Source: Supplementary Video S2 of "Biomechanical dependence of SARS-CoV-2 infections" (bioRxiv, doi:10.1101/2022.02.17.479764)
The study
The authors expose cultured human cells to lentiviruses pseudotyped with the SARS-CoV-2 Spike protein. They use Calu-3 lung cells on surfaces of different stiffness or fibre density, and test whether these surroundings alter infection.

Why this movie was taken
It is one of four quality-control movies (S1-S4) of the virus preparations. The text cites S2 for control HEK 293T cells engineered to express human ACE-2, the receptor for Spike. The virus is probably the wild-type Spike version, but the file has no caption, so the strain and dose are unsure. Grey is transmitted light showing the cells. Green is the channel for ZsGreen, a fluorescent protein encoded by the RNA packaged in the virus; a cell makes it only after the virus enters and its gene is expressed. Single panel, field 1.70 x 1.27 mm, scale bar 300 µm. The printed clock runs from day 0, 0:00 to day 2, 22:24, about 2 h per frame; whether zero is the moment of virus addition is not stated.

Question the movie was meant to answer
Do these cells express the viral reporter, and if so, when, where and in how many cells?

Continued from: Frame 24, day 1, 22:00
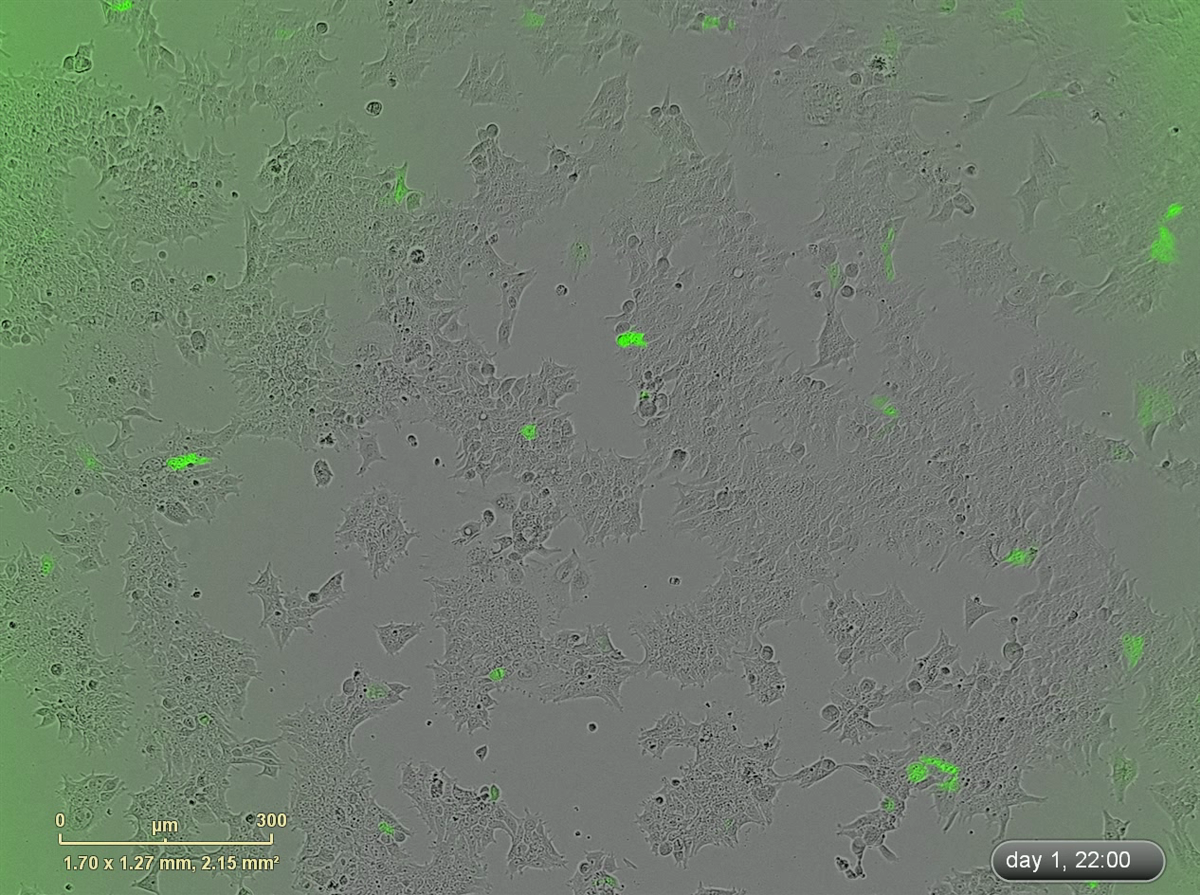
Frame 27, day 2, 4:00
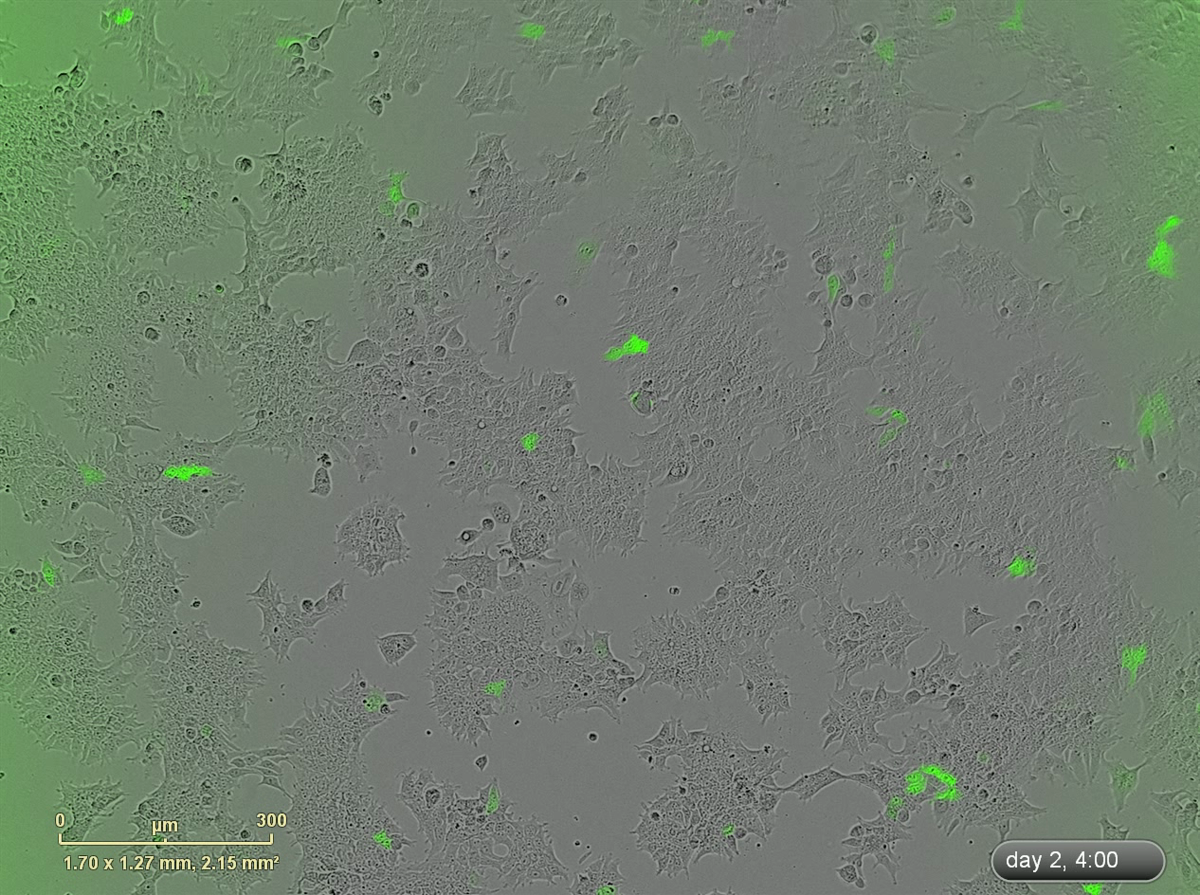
Most new ZsGreen is now being made in cells that had already switched on, while onset continues more weakly: about half a dozen faint sites have emerged since 22:00, including some within the lower-central and lower-right islands and in the right-hand network. These are slow starters, still far dimmer than the first cells.

In the right-hand network, three elongated pieces now lie side by side. The upper two were already neighbours on day 1 and may be daughters. The lower one came on later, by itself and much fainter, so it is more likely an independent infection than an equal share of an older cell's protein. At the central network's left edge, the brightest cell or pair extended a ZsGreen-filled arm into the bare gap by 0:00 and has kept it, so strong expression is not obviously preventing spreading or migration.

Several weak cells along the top and in the small right-edge cluster have brightened. The compact cell in the island below centre flattened at 0:00, becoming broader and dimmer at its peak without losing total reporter, and has gained more since.

The lower-right arc keeps its shape but is still growing, with about a third more ZsGreen area than at 22:00. The sheet around it has not turned positive, so nothing suggests expanding fusion. Most cells remain negative.

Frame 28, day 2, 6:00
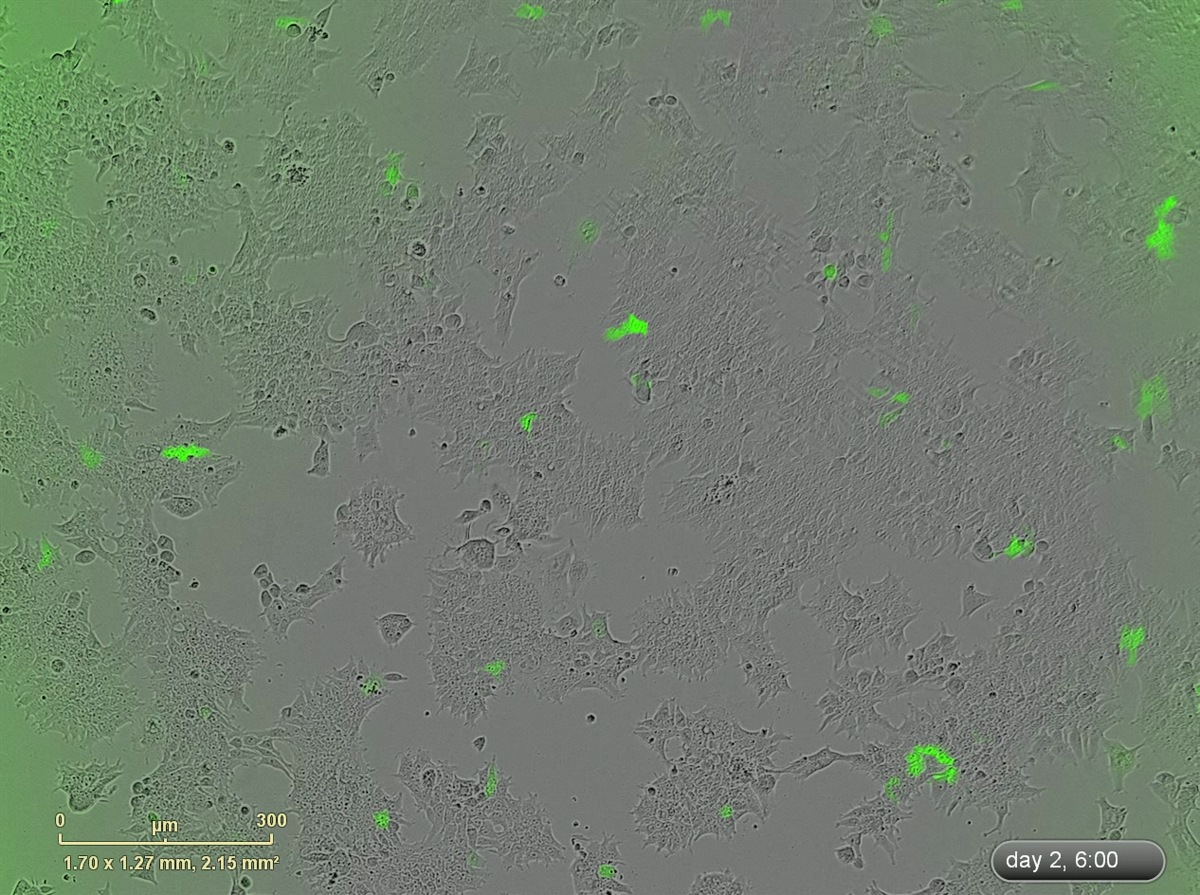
Cells that already make ZsGreen are now mainly accumulating reporter, dividing or changing shape, with only a few faint new starters. In the right-hand network, the three positive pieces have separated more clearly and each has its own outline, which argues against fusion. Shared ancestry is plausible for the upper two but doubtful for the lower one. Above them, an elongated positive cell has become compact and brighter, probably because rounding concentrated its reporter.

At the lower margin of that network, a bright cell has stretched toward a large, newly rounded neighbour that remains reporter-negative. This contact shows no ZsGreen transfer. The neighbour may be entering mitosis, and fresh domes in several islands, including a large one below centre, suggest that cycling continues.

Deeper in the network, a cluster of dark granules has appeared where the sheet was smooth. It probably marks a fragmenting, dying cell or its debris; having no detectable ZsGreen, it offers no link between death and reporter expression. The lower-right arc persists, and most cells remain negative.

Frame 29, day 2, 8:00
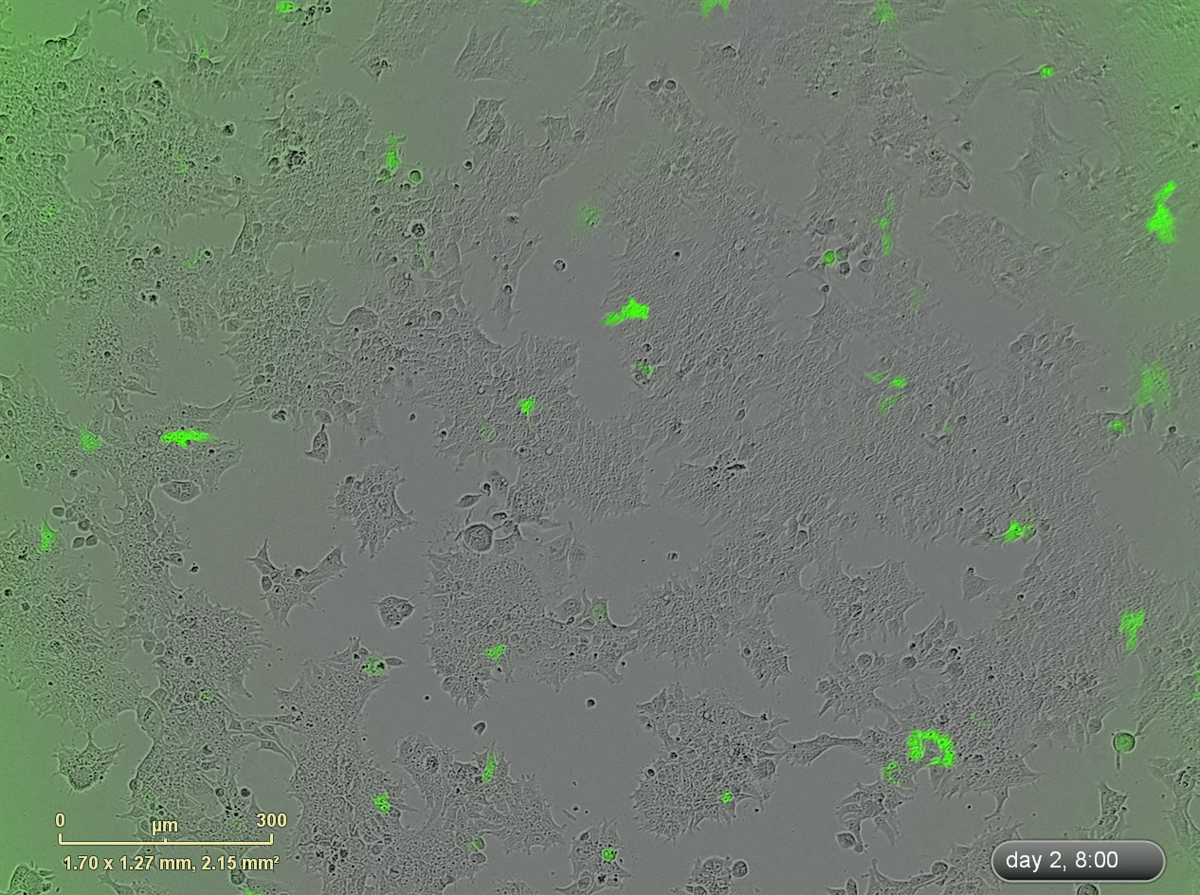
Rounding and respreading now dominate, in reporter-positive and negative cells alike, with no convincing new wave of onset. Near the upper right, a stretched ZsGreen-positive cell has drawn into a compact bright body. Toward the lower right, an angular, faintly positive cell has become a sphere about 34 µm wide on thin tethers, probably retraction fibres. Both fit mitotic entry, though detachment or death could look similar.

In the opposite direction, the rounded cells in the small isolated island at left have flattened into spiky, adherent ones. The large dome beside the bright cell at the network's lower margin is also gone, leaving a flatter profile still without ZsGreen. That favours transient rounding over death, but no cleavage is seen.

Below the central network's brightest cell, a large dome had carried ZsGreen only in a crescent along its rim, as if a positive cell or a strip of cytoplasm wrapped around it. It has now given way to small round bodies beside a compact ZsGreen patch; division and fragmentation are both possible. The dark granules have gathered into streaks, supporting debris. The three-piece group and lower-right arc hold steady.

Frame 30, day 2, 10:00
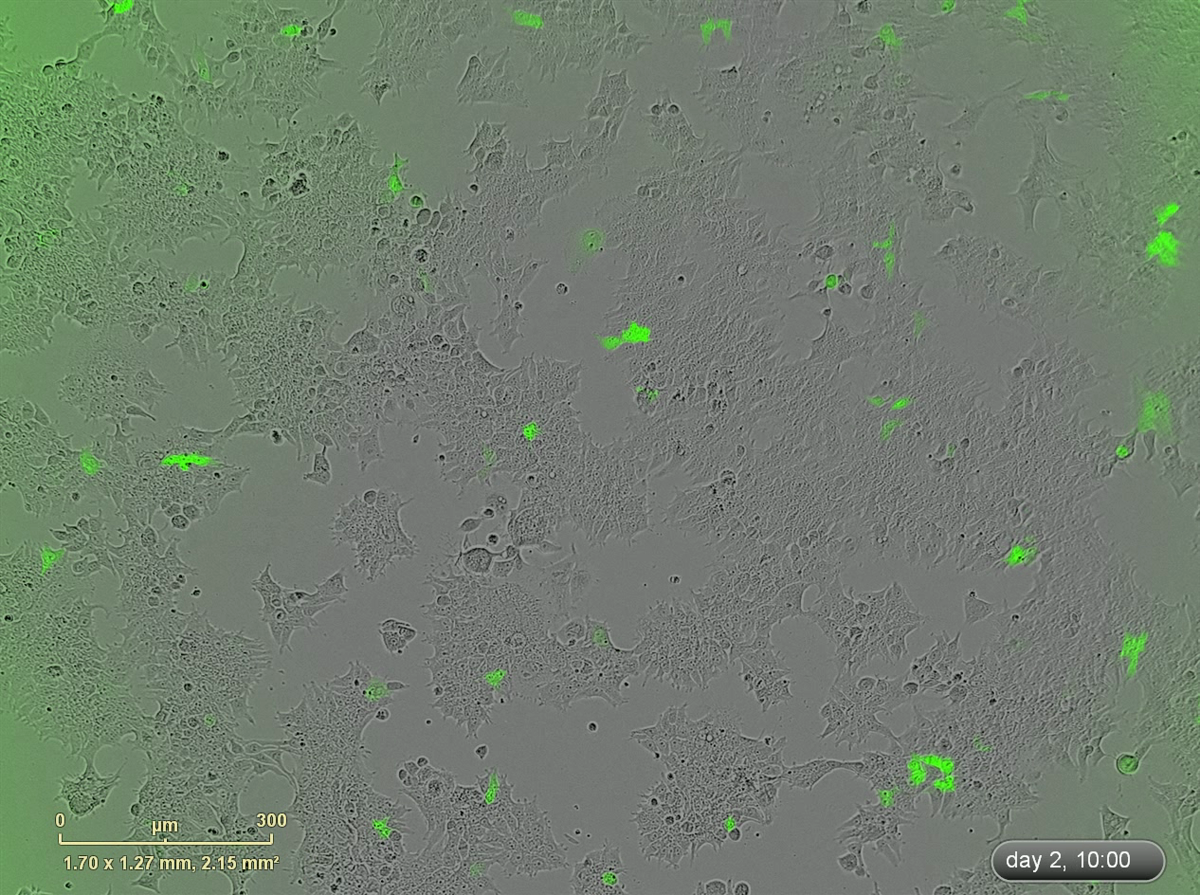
Positive and negative cells are still rounding and respreading, with no clear wave of new ZsGreen onset; extra positives along the top mostly came into view when the field shifted. Near the upper right, the compact positive body has become two abutting pieces laid out along the thin shape it had before. It probably rounded for mitosis and divided within about two hours, its daughters keeping the reporter and respreading.

Negative cells show both outcomes. Below the bright elongated cell in the branched island, a large oval cell that had stayed domed for several hours has given way to about three abutting round bodies, so a multipolar division, or more than one cell, is possible. The large dome in the island below centre is still up after four hours, held by fine retraction fibres and uncleaved.

The weakly positive sphere at lower right is also still round, now held by a tether toward the sheet. Two hours or more without cleavage makes delayed mitosis or detachment more plausible. A positive cell near the right edge has become compact and brighter, consistent with rounding. The arc and three-piece group persist.

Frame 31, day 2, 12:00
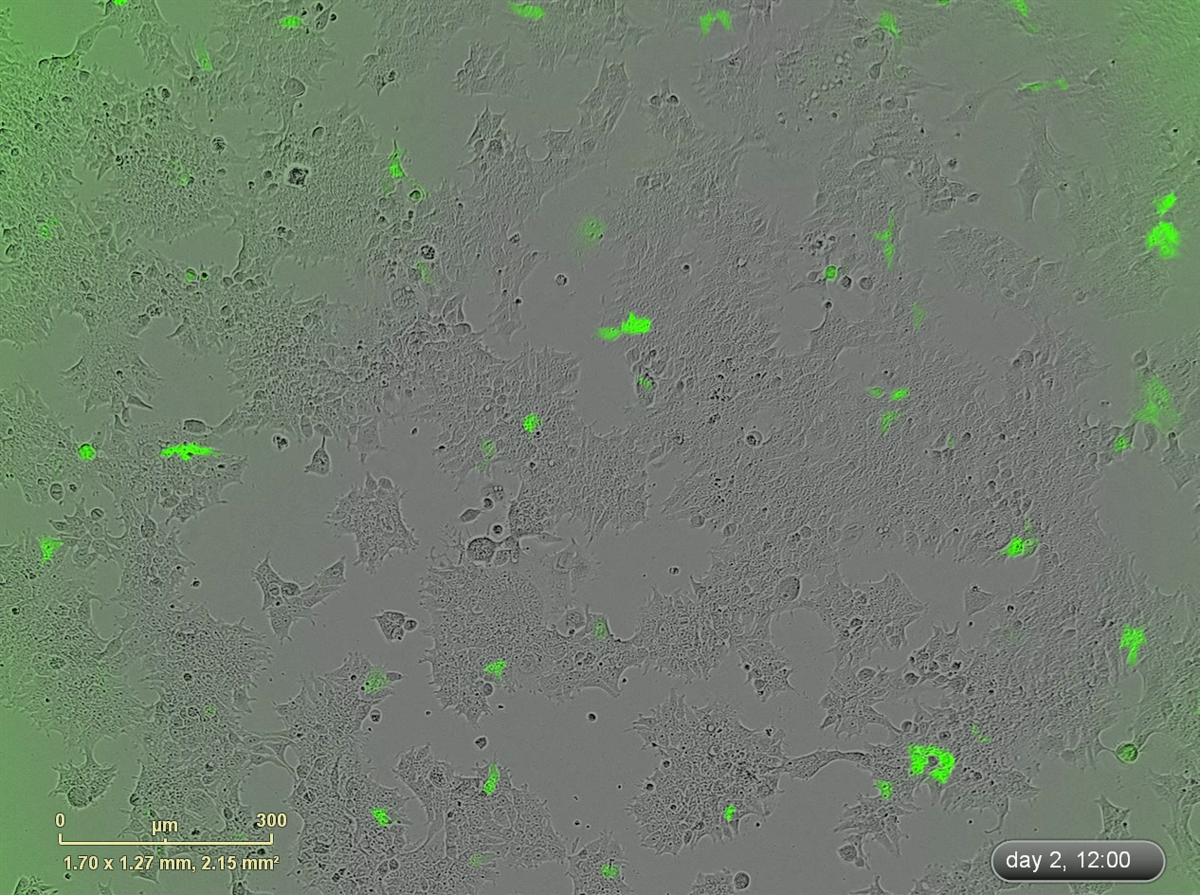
Rounding and respreading continue in positive and negative cells, again with no clear wave of ZsGreen onset, while total reporter is still rising, by roughly half since 4:00. The compact positive cell near the right edge has broadened and dimmed, so its brightening at 10:00 probably came from concentrated protein rather than faster synthesis. Conversely, a positive cell in the branched island has drawn into a compact, brighter sphere. Near the upper right, the two pieces left by the rounded positive cell have moved further apart in line, which favours daughters sharing the reporter, though cleavage itself fell between frames.

Negative cells round too: a large oval has risen at the neck joining two lower islands, and a granular sphere deeper in the network could be mitotic or dying. The dome in the island below centre, about 43 µm wide, is still up and uncleaved after six hours, which is long for an ordinary mitosis. The weak sphere at lower right also remains tethered and uncleaved, making ordinary mitosis less likely there as well. The arc and three-piece group persist.

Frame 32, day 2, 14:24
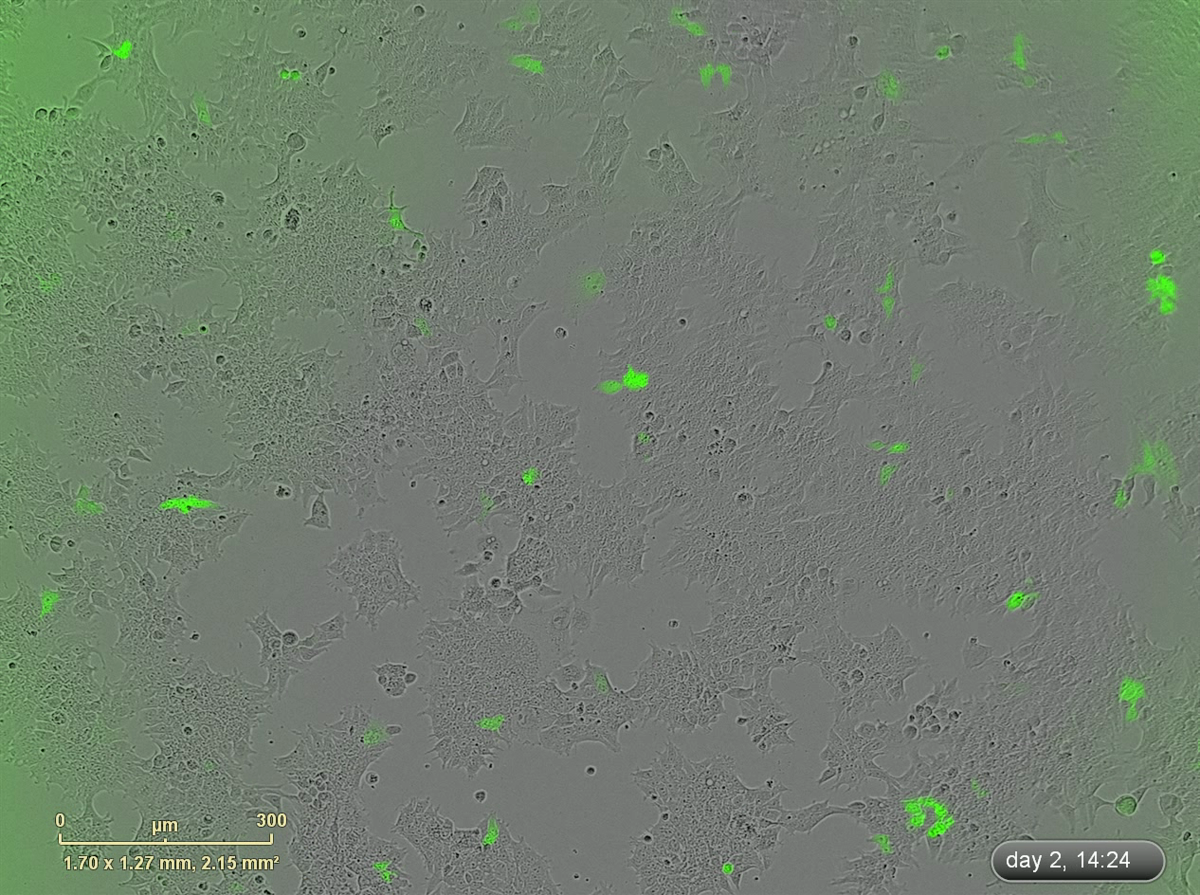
The culture is still cycling, and I see no clear new ZsGreen onset; the new positives along the top came into view when the field shifted. Positive cells across the field look about a sixth dimmer than at 12:00 all at once, which is an imaging change rather than loss of reporter. In the branched island, the ZsGreen-positive cell that was a sphere at 12:00 is now two or three abutting lobes, so it probably divided and its daughters are respreading. Near the top left, another positive cell has resolved into two small abutting pieces, probably daughters sharing one provirus. Near the right edge, the brightest group has become more lobed, from division or reshaping.

Among negative cells, the large dome below centre has flattened back into one granular patch without any visible cleavage, so its long rounding was reversible; failed mitosis is possible. The oval at the neck between lower islands has given way to smaller bodies, by division or fragmentation. Just above the lower-right island, neighbours have drawn into a grape-like cluster of round cells, either several in mitosis or loosening adhesion.

The weak sphere at lower right remains uncleaved and tethered on both sides, so it still holds some adhesion. The arc and three-piece group persist.

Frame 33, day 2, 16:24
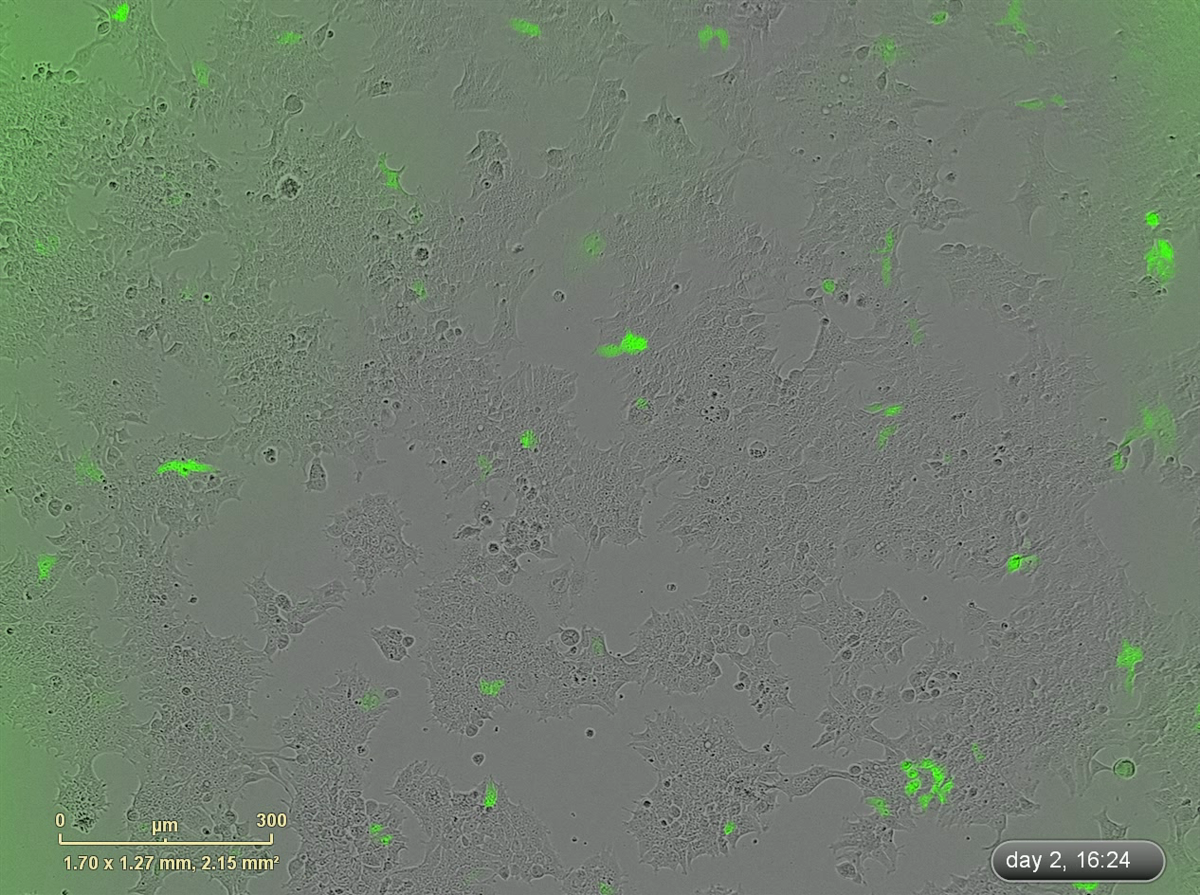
Cells keep cycling without a clear wave of reporter onset; the extra positives along the bottom came into view as the field shifted, and a very faint patch that had begun to show in the lower-left sheet persists. In the lower-right island, the ZsGreen-positive arc has loosened into a ring of distinct bodies, two of them rounded on its inner left side. Separate cell outlines weaken the fusion alternative. With the rounding and splitting seen earlier in this group, they favour a clone from one or a few infected founders, though not every body's ancestry can be traced.

Near the top left, the two abutting positive pieces have become one broader, dimmer patch, as expected if daughters are respreading. Among negative cells, the grape-like cluster has partly flattened and put out protrusions, so some of its rounding was reversible; several round cells and dark bodies remain. A new dome has risen beside a faintly positive cell below centre, possibly entering mitosis.

The weak sphere at lower right is still uncleaved and about as wide as at 8:00, held most clearly by its left tether, making stalled division or detachment more likely.

